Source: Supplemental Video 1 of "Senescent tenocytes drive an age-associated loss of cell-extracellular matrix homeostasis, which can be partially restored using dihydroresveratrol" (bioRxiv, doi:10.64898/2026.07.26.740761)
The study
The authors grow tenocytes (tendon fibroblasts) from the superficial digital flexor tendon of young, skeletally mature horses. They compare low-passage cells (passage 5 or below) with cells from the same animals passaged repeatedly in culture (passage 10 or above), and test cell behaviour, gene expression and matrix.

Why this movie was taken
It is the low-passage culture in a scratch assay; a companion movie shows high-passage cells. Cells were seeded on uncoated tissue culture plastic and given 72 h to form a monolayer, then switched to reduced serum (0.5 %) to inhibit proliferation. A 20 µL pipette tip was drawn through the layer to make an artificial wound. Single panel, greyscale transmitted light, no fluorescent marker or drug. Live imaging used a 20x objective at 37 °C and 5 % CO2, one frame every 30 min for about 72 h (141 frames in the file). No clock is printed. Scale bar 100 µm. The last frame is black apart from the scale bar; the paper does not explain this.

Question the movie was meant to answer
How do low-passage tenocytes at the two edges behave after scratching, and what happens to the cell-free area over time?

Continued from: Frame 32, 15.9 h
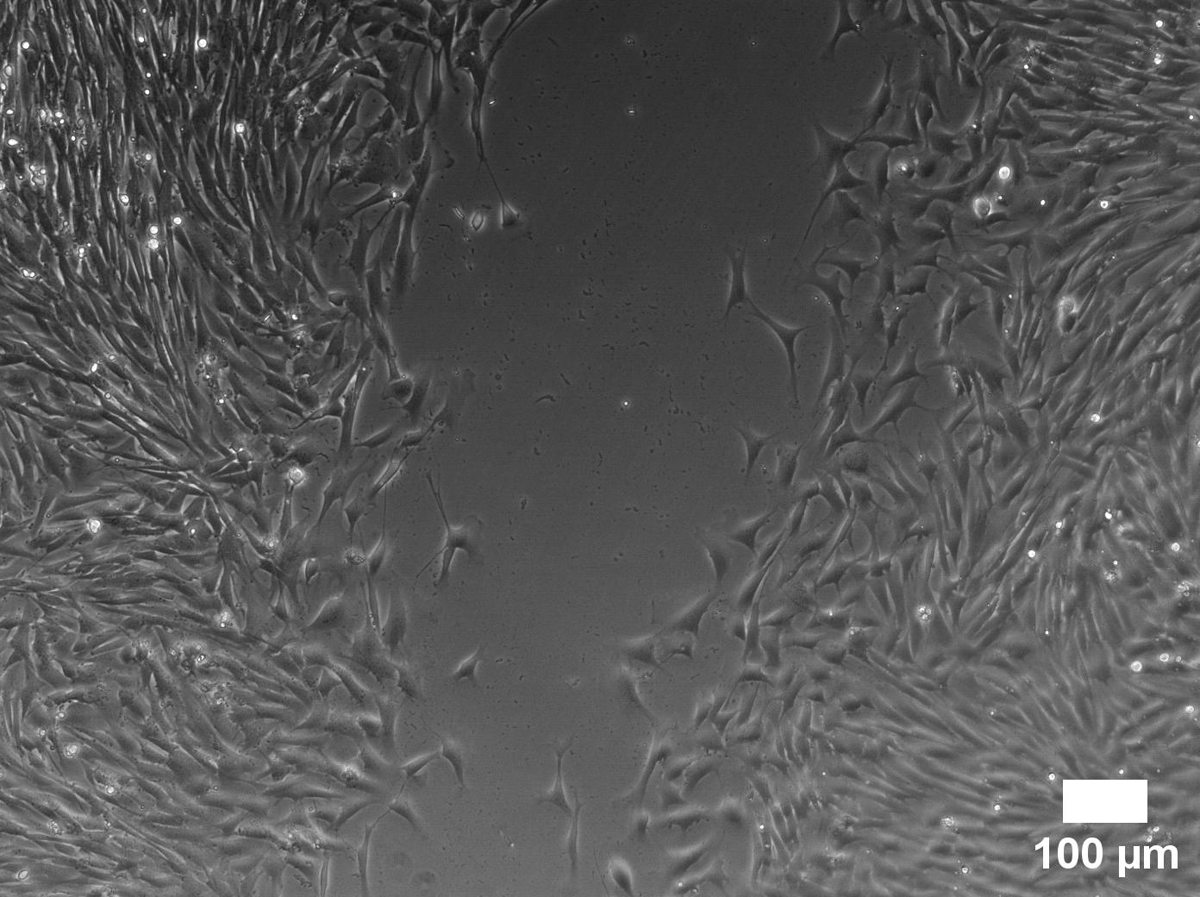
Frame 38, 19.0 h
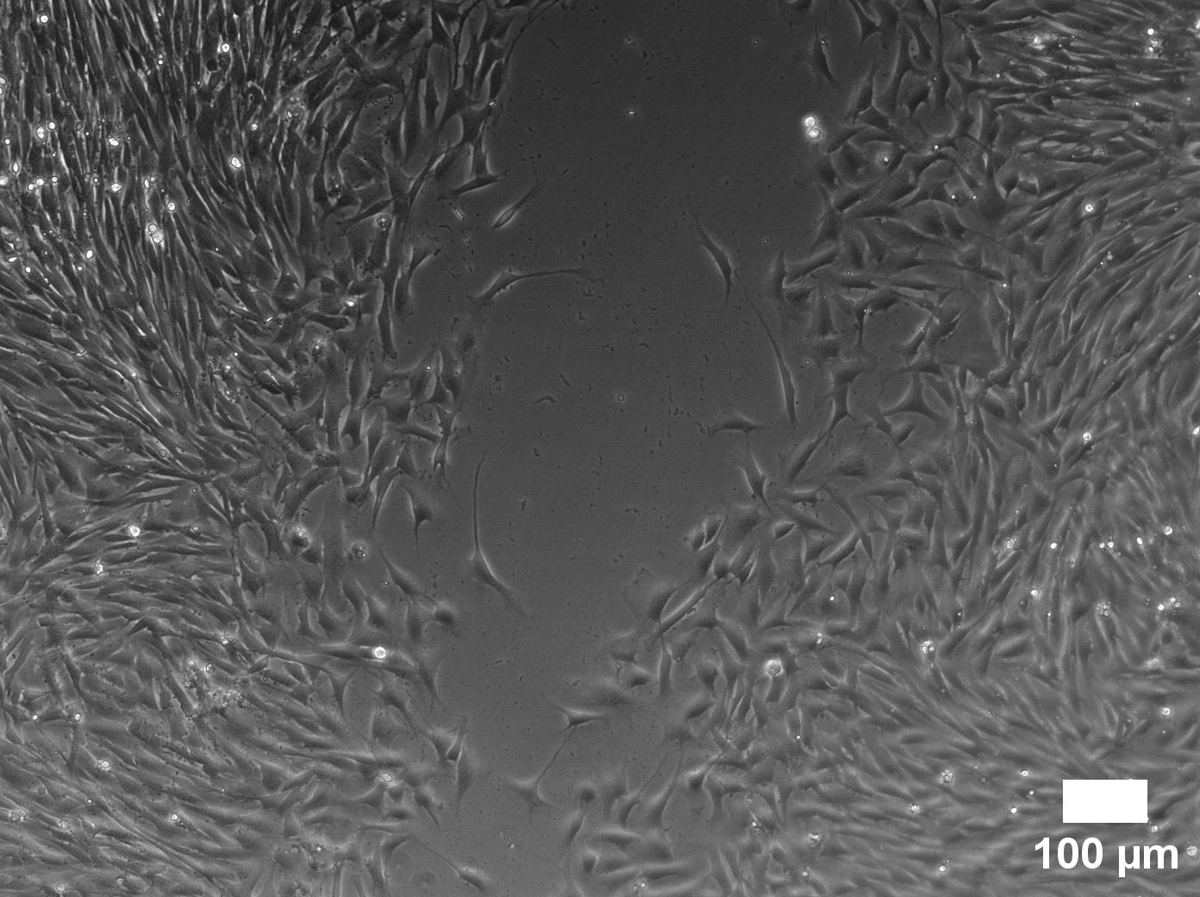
Closure continues along the whole wound: the gap loses about a fifth to a quarter of its area, in similar amounts in its upper and lower halves, so it stays narrowest toward the bottom. The upper-left margin hardly moves while the upper right gains some tens of micrometres. The left middle gains roughly 40–50 µm as its packed tenocytes flatten and spread out. Toward the bottom, cells from opposite margins now lie only about 60 µm apart.

The lower likely daughter migrates about 140 µm across the gap by 18.5–19.0 h, then slows beside the right margin's leading cells. Contact probably dampens its protrusion there. So division can seed cells that help bridge the wound, qualifying my view that they lack bias across it. One of the upper-left pair sends a process about 100 µm straight into the gap, but its body hardly follows, so protrusion can outrun traction.

Several cells on both margins round up and become two-lobed, and some then flatten, which fits mitosis. One lower-left rounded body stays unspread after its likely division, so that daughter's survival is uncertain.

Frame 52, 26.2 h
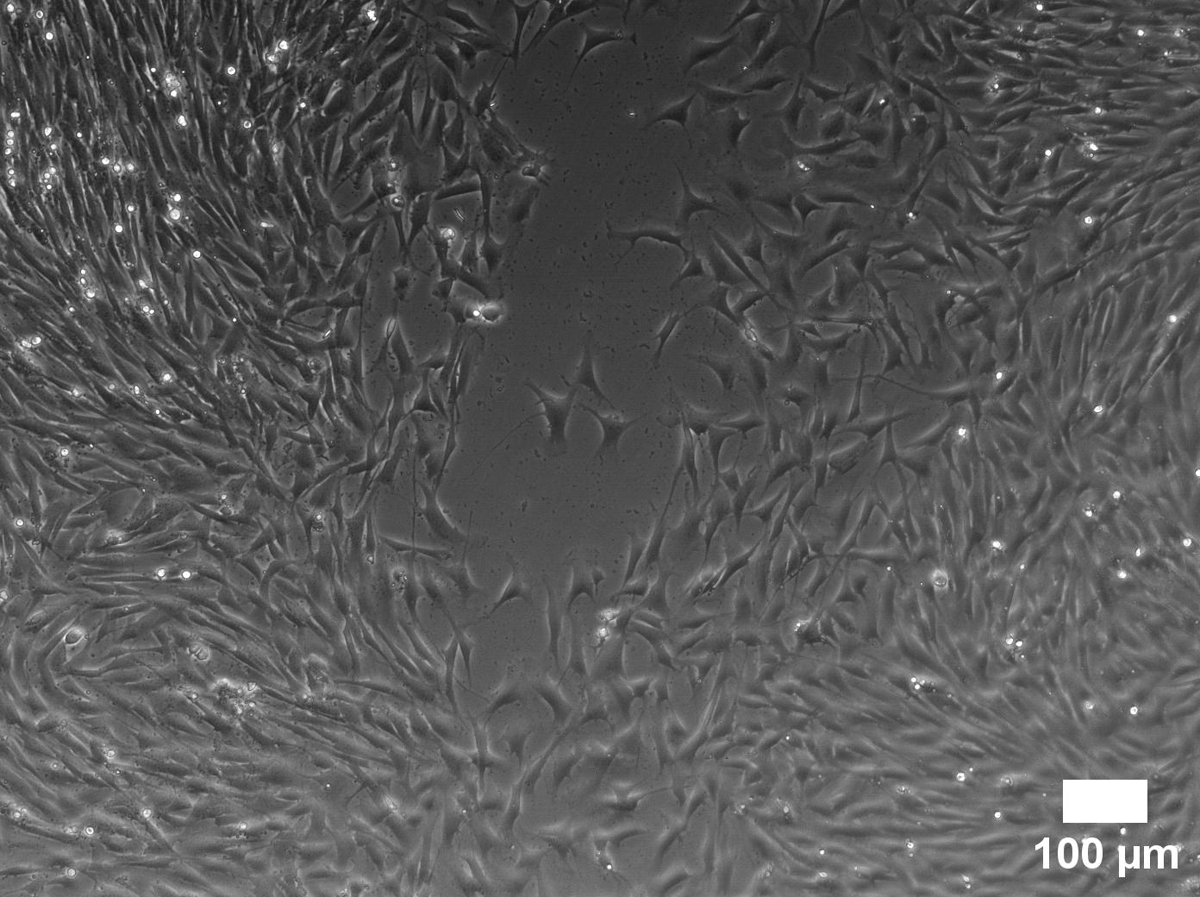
The wound has begun to fuse. Opposing tenocytes first touch near its lower end at about 20–20.6 h, and by 26.2 h that end is joined as a nearly continuous, crowded layer, while the open area falls by nearly 60%. Closure is lopsided: the right front's upper half, slower before, gains about 140–170 µm as a loose fan, while much of the left edge, still lined by cells parallel to it, gains little. Lower crowding on the right probably leaves more room for polarising.

The cell whose process outran its body probably catches up: by 22.6 h a compact cell lies where the tip had been, and it later contacts the right margin. So that protrusion may have anchored a delayed rear release. A chain from the left middle stretches out, then separates as three cells mid-gap.

Two-lobed rounded cells at both margins flatten within an hour or two, supporting continued division. By contrast, small bright bodies accumulate and stay compact in the packed left sheet, favouring dying cells or debris.

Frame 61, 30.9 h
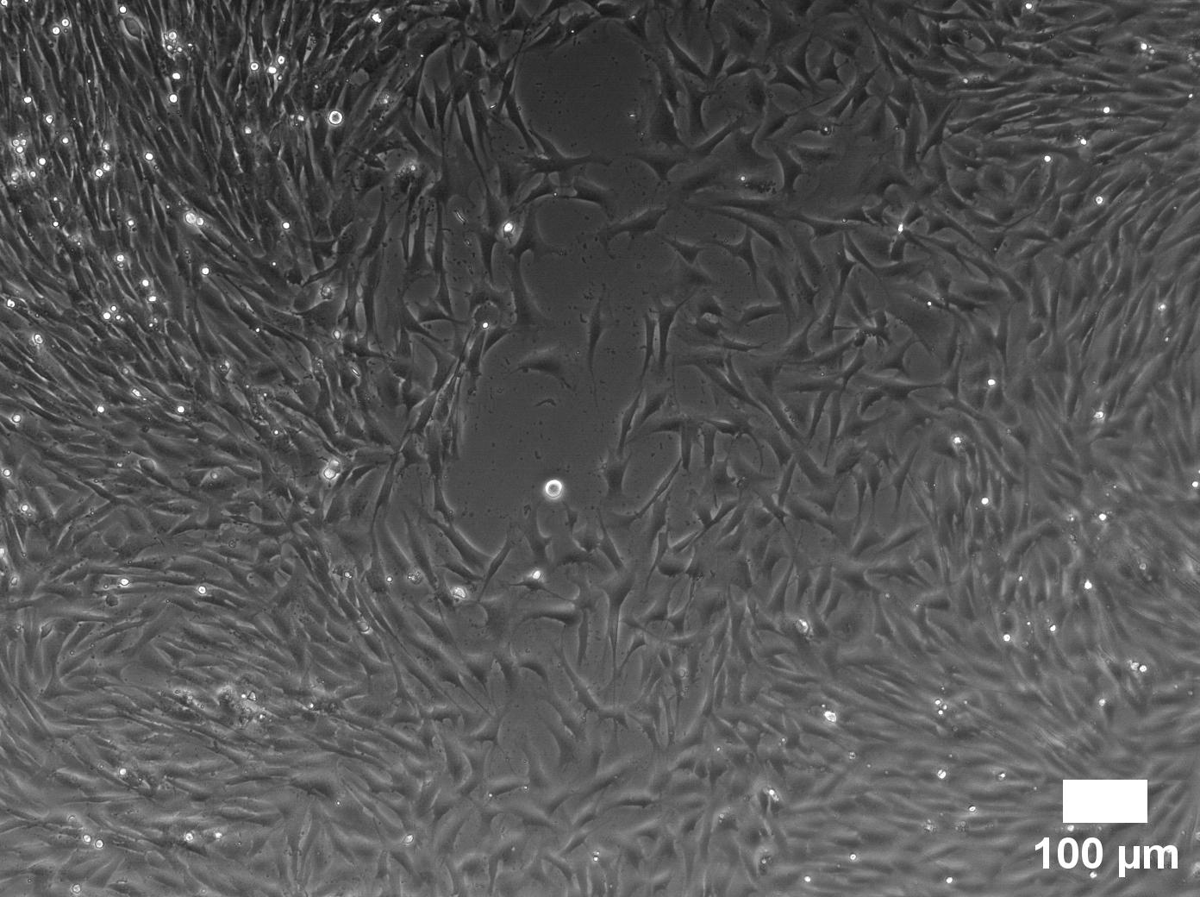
The wound is breaking into separate pockets as tenocytes bridge it, so closure no longer proceeds only by zipping up from the lower end. Between 29.8 and 30.9 h, cells stretched out from both upper margins appear to meet, isolating a rounded opening above that is also bordered by cells at its top. Below, the fused end climbs roughly 100 µm. Overall, open area falls by about half. Such bridges probably offer later cells contacts and tension to align along, though no force is measured here.

The lower left edge, lined by cells parallel to it, still barely moves while the right front advances about 70 µm, again consistent with alignment limiting migration. The mid-gap trio disperses mainly along the wound: one becomes a spindle, and another probably rounds up by 30.9 h, either for mitosis or detachment.

Within the left sheet, a cell rounded at 29.3 h becomes ragged, then compact, without clear daughters. Death is as plausible as division there.

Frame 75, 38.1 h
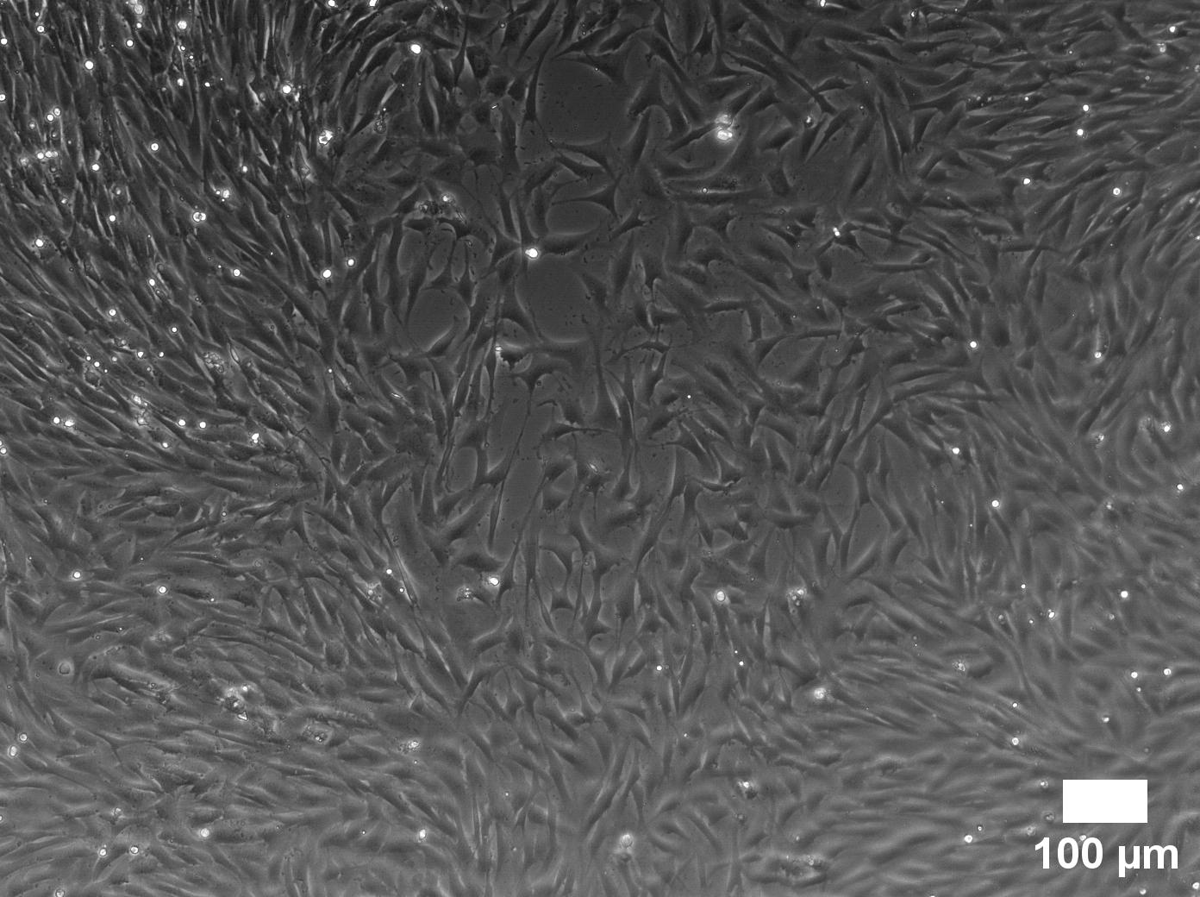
The tenocytes have turned the remaining wound into a few small pockets, restoring near-continuous coverage but not yet tendon-like order. Open area falls by more than two-thirds. The lower opening narrows as cells enter from the right and from the fused end below. A bridge splits it by about 34.5 h; by 37 h its lower part is reduced to narrow slits, but its upper part survives at 38.1 h as a pocket roughly 90 µm across. The isolated upper pocket is still about 100 µm across. Cells bow inward around the surviving pockets and span between contact points, a shape that suggests actomyosin tension along their edges, although no force is measured.

The rounded mid-gap cell gives way to two touching, spreading cells at 31.4 h, which have moved apart by 32.4 h. This fits mitosis rather than detachment. Two other ragged, bright cells in the gap lose their brightness between 34.5 and 35.5 h, which is also compatible with division. By contrast, a compact body at the upper-left bridge persists throughout, favouring a dying cell or debris.

Cells in the former wound remain broader and variously oriented, while the left sheet keeps its dense parallel streams, so coverage precedes realignment.

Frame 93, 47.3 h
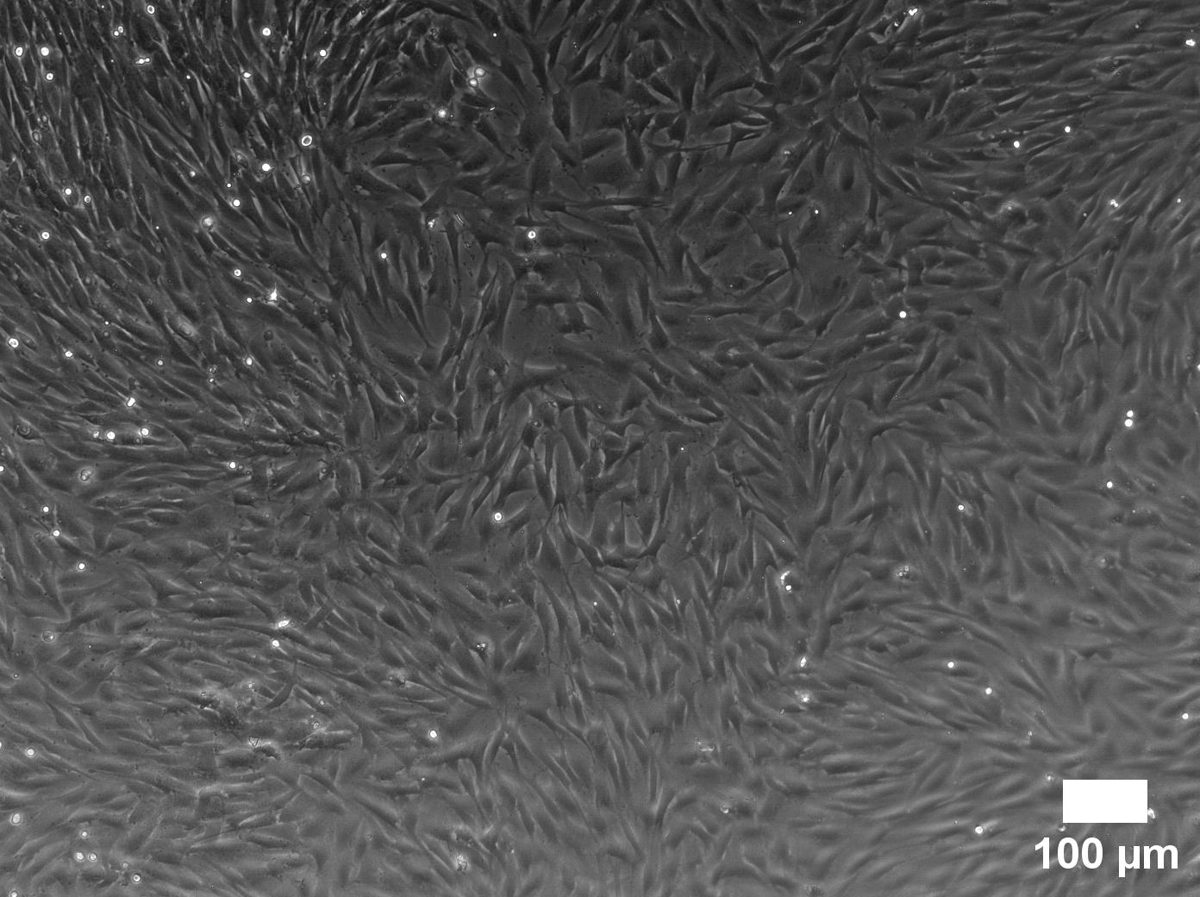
The tenocytes have almost completed coverage, and the former wound is shifting from bridging to filling in. The upper pocket, about 100 µm across at 38.1 h, shrinks gradually until cells cover most of it by 47.3 h. Two pockets at the left middle close more slowly. One first stretches to roughly 65 × 105 µm at 42.2 h, then shrinks to about 30 × 55 µm; cells subdivide the other, leaving a pale patch about 45 × 85 µm that is either bare or covered by a very flat cell. Each pocket is ringed by cells lying along its rim, so few point inward, again consistent with alignment slowing closure; rim contraction could also contribute.

Division probably still supplies cells here. Several rounded, bright cells in the former wound at 41.1 h have lost their brightness by 42.7 h, and one that rounds at 44.2 h is two-lobed at 44.8 h and gone by 45.8 h, though daughters cannot be followed. By contrast, the compact body at the old upper-left bridge still persists, and such bodies thin out in the left sheet, perhaps by detaching.

As crowding rises, cells in the former wound form small local streams, but these run in different directions and still meet the left sheet's long streams abruptly. Realignment has begun only locally.

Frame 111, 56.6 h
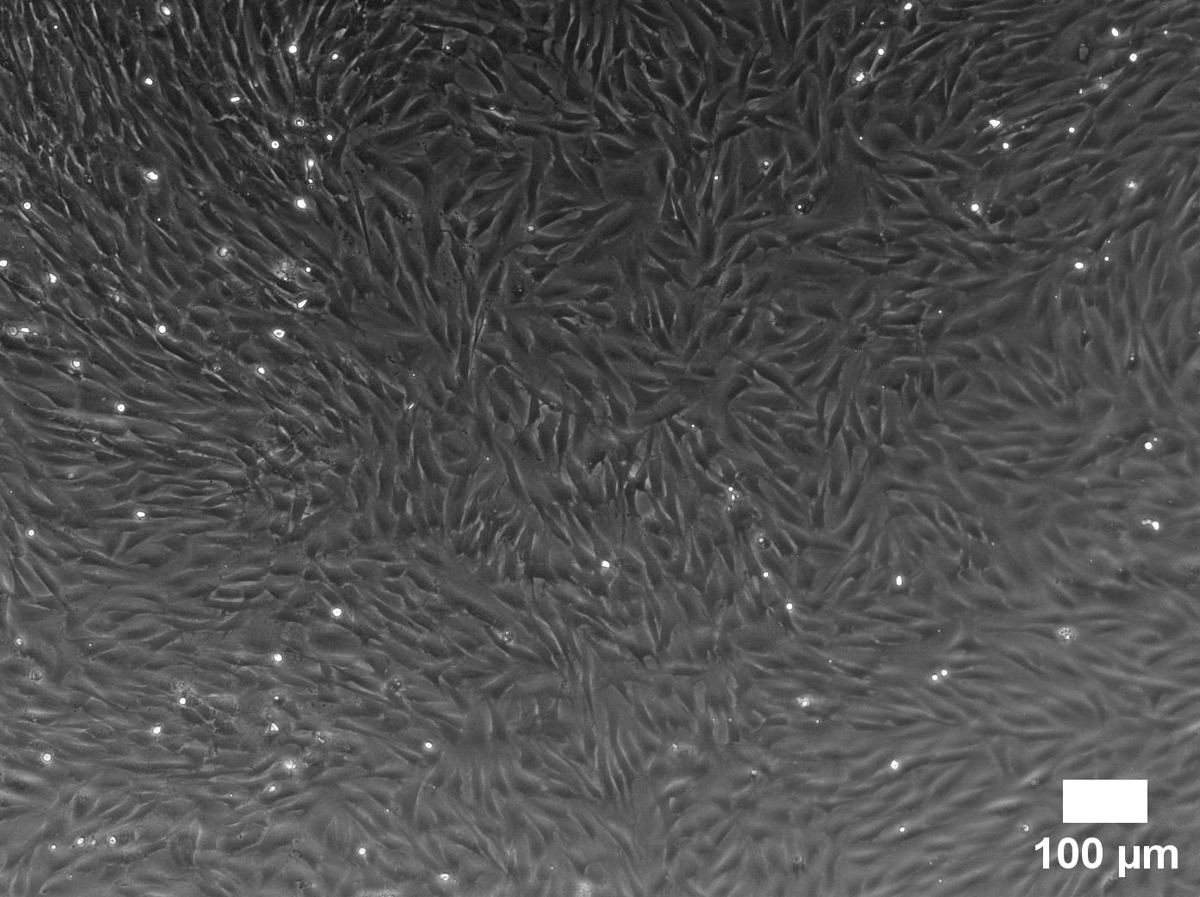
The low-passage tenocytes have finished closing the wound and are now packing and sorting it. By about 52 h no clear opening remains at the left middle, and its last flat, sparse patch is taken over by elongated cells. With no free edge, contacts probably restrain protrusion, so cells mostly rearrange among neighbours.

Across the former wound, cells look narrower and more crowded, and local streams lengthen. At the left middle, a stream running along the old wound now abuts the left sheet's oblique one. Farther down, where streams converge, cells form a jumbled, rough-textured patch, already hinted at by 47.3 h and broader by 56.6 h. In other spindle-cell cultures, such alignment defects can gather cells. Order is still patchy, so coverage has outpaced realignment.

One cell at the left sheet's margin becomes ragged by 51.9 h, then stays bright and compact through 56.6 h, suggesting death rather than mitosis. The thinning of bright bodies I noted there has nearly stopped. A cell in the former wound rounds at 50.9 h, is two-lobed at 51.4 h and no longer bright by 51.9 h, so division probably still occurs.

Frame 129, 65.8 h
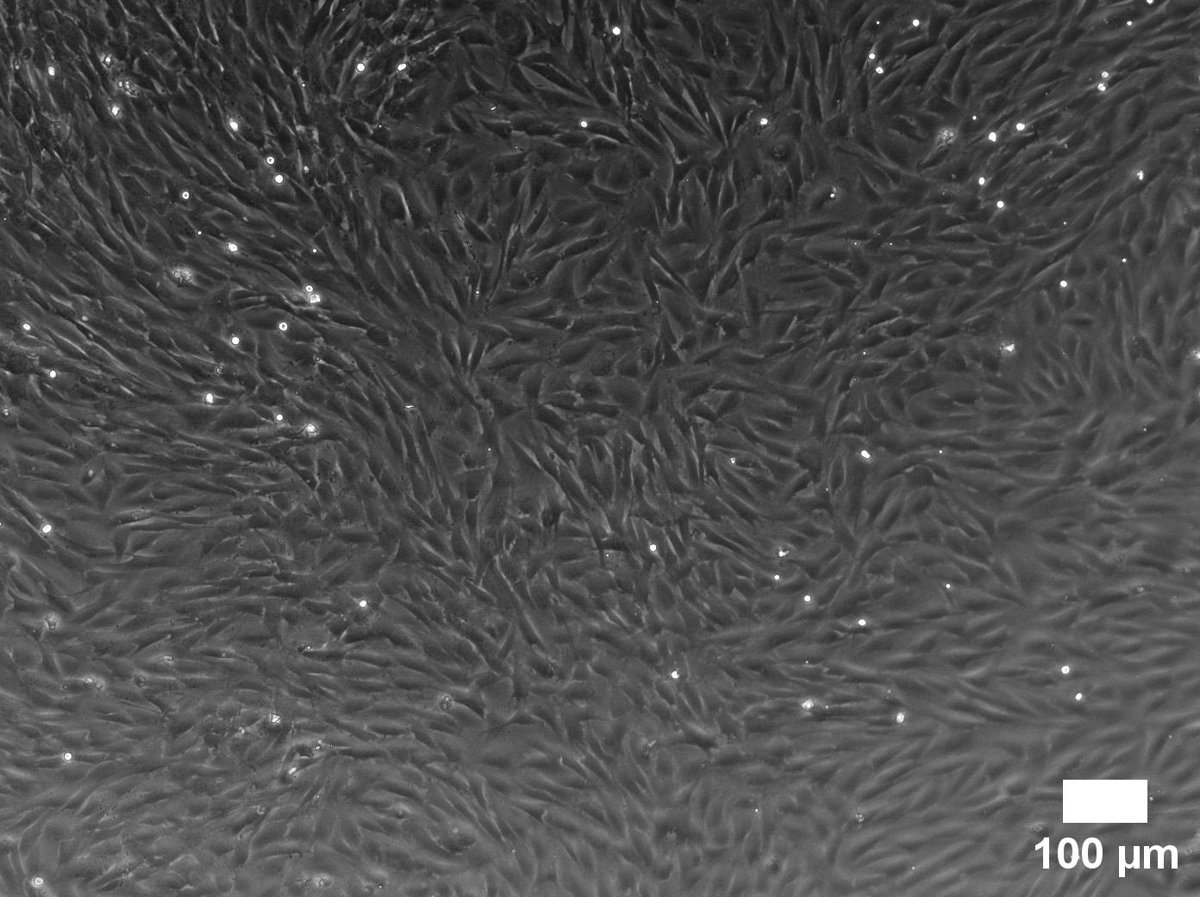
The tenocytes are refining their alignment within a closed layer, and the old left boundary is becoming harder to find. The left sheet's oblique stream, which abutted the one along the old wound, now bends gradually into it. The rough patch below becomes less conspicuous, probably as contact guidance and small neighbour exchanges ease packing, so it was not a lasting defect. Higher in the former wound, cells still form short, conflicting streams.

The cells keep moving without a free edge. One bright body in the left sheet drifts about 85 µm toward the former wound, probably carried by cells beneath, while others hardly shift.

Cells are probably also being lost. In the left sheet, one ragged at 56.6 h becomes compact and stays so through 65.8 h; another does this from 62.7 h. Such persistence favours death over mitosis. A ragged, bright cell in the former wound at 58.1 h is gone by 59.7 h, so occasional division remains possible. Coverage nevertheless holds, with no pocket reopening.

